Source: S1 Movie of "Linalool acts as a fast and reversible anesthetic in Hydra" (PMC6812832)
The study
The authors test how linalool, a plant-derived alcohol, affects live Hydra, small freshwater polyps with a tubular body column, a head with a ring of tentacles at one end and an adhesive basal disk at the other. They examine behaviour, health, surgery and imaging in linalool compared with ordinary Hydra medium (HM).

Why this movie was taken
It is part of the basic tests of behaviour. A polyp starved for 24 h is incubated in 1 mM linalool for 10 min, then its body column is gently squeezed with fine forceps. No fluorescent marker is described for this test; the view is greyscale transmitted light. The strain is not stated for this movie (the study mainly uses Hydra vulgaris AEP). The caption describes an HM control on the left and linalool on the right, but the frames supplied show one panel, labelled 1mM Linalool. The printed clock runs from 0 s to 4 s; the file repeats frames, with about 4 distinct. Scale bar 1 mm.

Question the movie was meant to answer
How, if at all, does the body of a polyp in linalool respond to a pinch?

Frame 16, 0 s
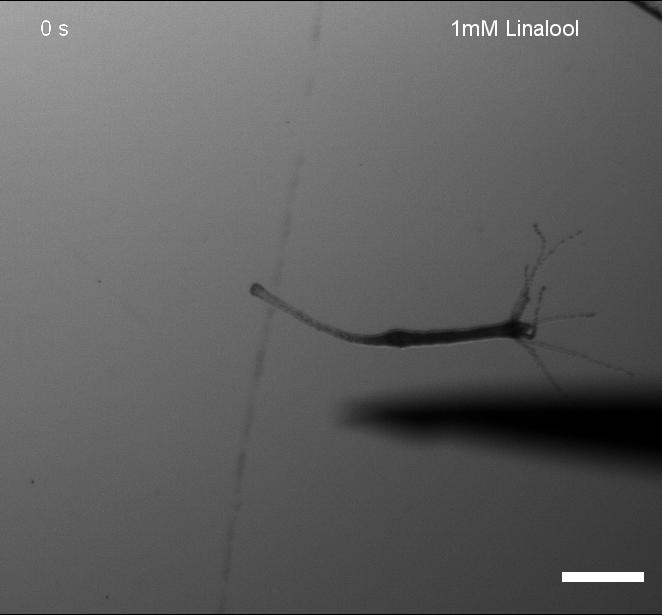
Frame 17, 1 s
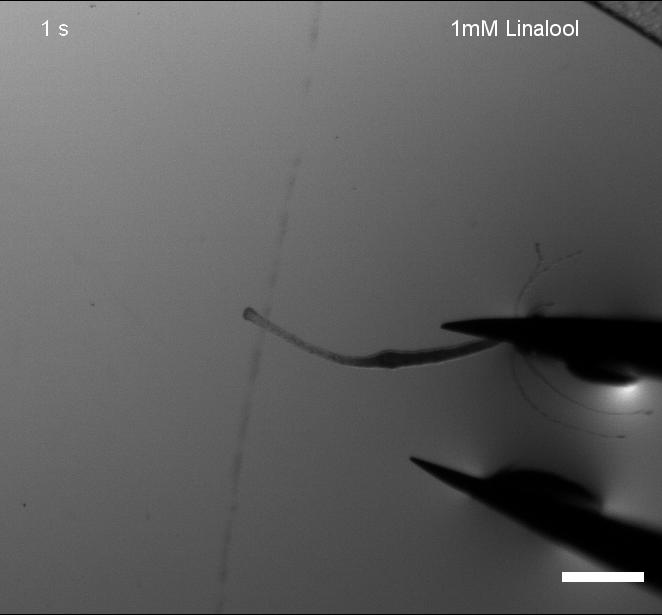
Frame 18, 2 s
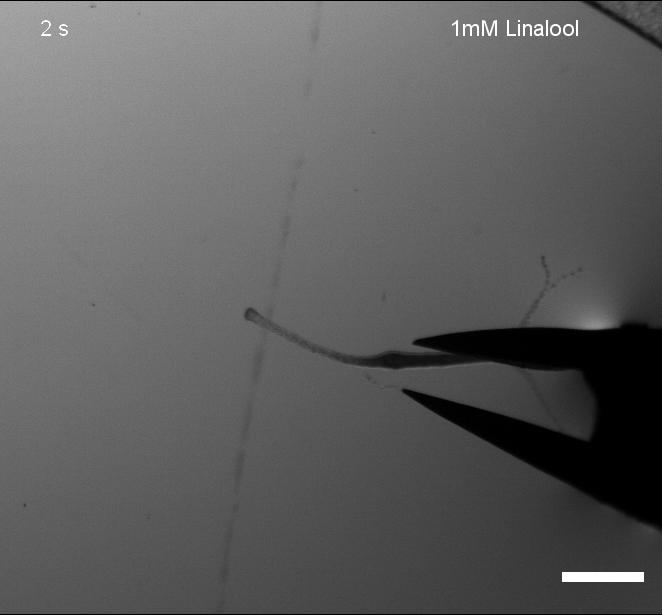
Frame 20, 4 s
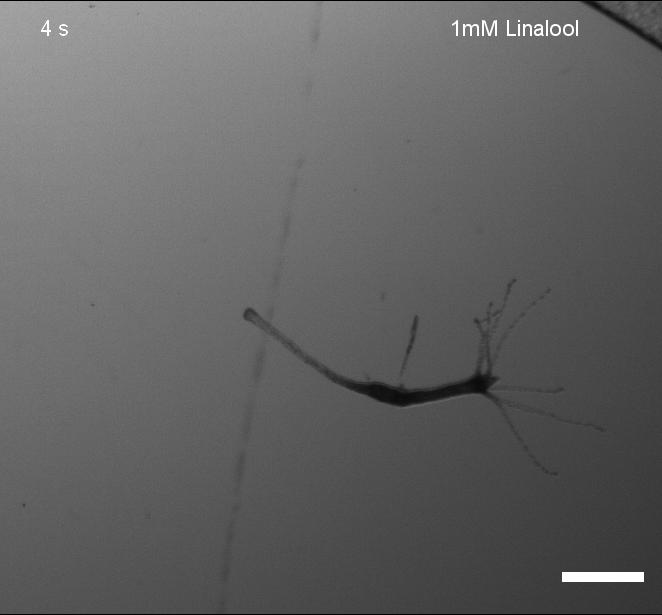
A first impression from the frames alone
Gripped polyp stays extended: the column-wide withdrawal is missing while a small length change remains on the head side. Frames: after the grip (earlier notes place the last of the closure between 3 and 4 s), the column is still about 3.2 mm long at 4 s and tapers normally to a slender peduncle. Earlier notes put the plain-medium polyp at nearly half its length lost by the same clock time. Foot-to-swelling length is unchanged at about 1.9 mm. The loss of about 0.2 mm lies between swelling and head, where the tissue is also slightly thicker. Known: balling up needs longitudinal ectodermal fibres to contract along the whole column. Inference: either contraction happened only near the grip and did not spread, or the tissue was squashed or tilted. The notes give totals of 3.5 and 3.2 mm but also a 5% loss, so the size of the change depends on the endpoints chosen and needs remeasuring.

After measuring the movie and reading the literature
Pinched anaesthetised Hydra shortens only where gripped
In this movie a Hydra polyp in linalool does not ball up when pinched: only the gripped stretch shortens and thickens while both ends keep their shape, which the source paper already describes as local swelling and local contraction.

Limits first. The local shortening was measured in one polyp and one pinch here. Grip force is unknown and this movie has no calcium signal, so why the response fails to spread is untested.

When an untreated Hydra is pinched, the whole column pulls in. The plain-medium half of this file shows it: 2.05 mm falls to 1.09 mm by 4 s and 0.85 mm by 5 s. The linalool polyp goes from 3.38 to 3.18 and 3.14 mm, a loss of 6-8% against an endpoint error of 0.02-0.04 mm.

Width along the column serves as a landmark map. From the foot to the swelling the maps before and after overlay to 0.02 mm. The part next to the head keeps its shape and is carried 0.19 mm closer. All the loss lies in the stretch between, 0.85 mm before and 0.65 mm after, where the forceps closed. It is thicker afterwards. The same overlay fails badly on the contracting plain-medium polyp, so the test can detect column-wide shortening. The first reader's placement was right but too broad.

Shortening with thickening fits lengthwise muscle, but a squeezed tube could also stay misshapen for a second. One linalool polyp in S8 favours muscle: after its first effective pinch it shortened from 2.76-2.95 to 2.2-2.3 mm, calcium stayed in a band at 1.8-2.1 mm from the foot, and the peduncle did not shift. The match is imperfect. Over a wider foot-side window the best fit moves by 0.05-0.08 mm, estimated volume falls, and after repeated pinches, including near the foot, length drops to 1.7 mm and two bands glow. In S2 one nerve-free polyp in linalool loses 8-10% of long axis against more than half in plain medium, without telling where. Missing withdrawal is thus seen in 3 of 3 linalool polyps, localised shortening in 2 of 2 where it could be mapped. Local contraction that fails to spread is the best reading, about 80% for this polyp; that conduction is what fails is inference.

The paper already reports this. Figure 1E marks the swelling, the text denies global contraction, the S8 caption limits calcium to the pinch site, and the discussion speaks of local body column contraction. S10D shows extended, locally bulged polyps in two other species. The nearest other paper opened found that heptanol, a gap junction blocker, abolishes pinch contraction even without nerves. Only the measured profiles are added. A possible spread of calcium around the ring but not along the axis depends on the threshold chosen and is only a lead.

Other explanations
1. Passive squashing as the main cause in S1 (about 15%). For: loss sits exactly at the grip; S1 alone cannot exclude it; one second without recoil is short. Against: thickening with volume roughly kept in S1, and calcium in the thickened bands in S8. 
2. Tilt (under 3%): 0.85 to 0.65 mm needs about 40 degrees in the middle segment only and would not thicken it. 
3. Tracing error (under 2%): two tracers agree, jitter 0.02-0.04 mm. 
4. Even shortening along the column (excluded in S1, 1 of 1; the test detects it in HM). 
5. These concern the missing withdrawal, not the local change. Weaker grip than in HM: cannot be measured; unlikely, since the paper reports n=5 animals per replicate in 2 replicates and 6/6 nerve-free (S2 caption). 
6. Whole-muscle block: unlikely given S8 (1 of 1). Raised threshold against conduction block: undecided.

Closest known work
PMC6812832 (source, opened): same observation, local swelling, local contraction, local calcium. Left as new: only the measured profiles. 
PMC3882753 (opened), nearest other paper: 0.06% heptanol abolishes pinch contraction in normal and nerve-free Hydra, so epithelial gap junctions are needed; a different alcohol, and the passages read do not say whether a local response remains (figure not seen). 
PMC8324302 (opened): mechanosensory response spreads fast through electrically coupled cells; no linalool pinch in the passages read. 
PMC10942621 (opened): nerve net background. 
PMC7452734 (search only, checks, not opened): whole-body muscle calcium imaging.

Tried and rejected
Endpoint jitter, three smoothing scales, chord length and a second tracer: the loss is not a tracing error. Even shortening: rejected in S1, with HM as positive control. My first statement that the S8 foot-side profile overlays over 0.3-1.8 mm was by eye; measured, it holds at 0.4-0.9 mm only and is withdrawn beyond that. Volume conservation in S8: not found. Circumferential calcium spread: threshold dependent. Thread as expelled gut content: already on the forceps before the grip. Literature searches found no nearer report.

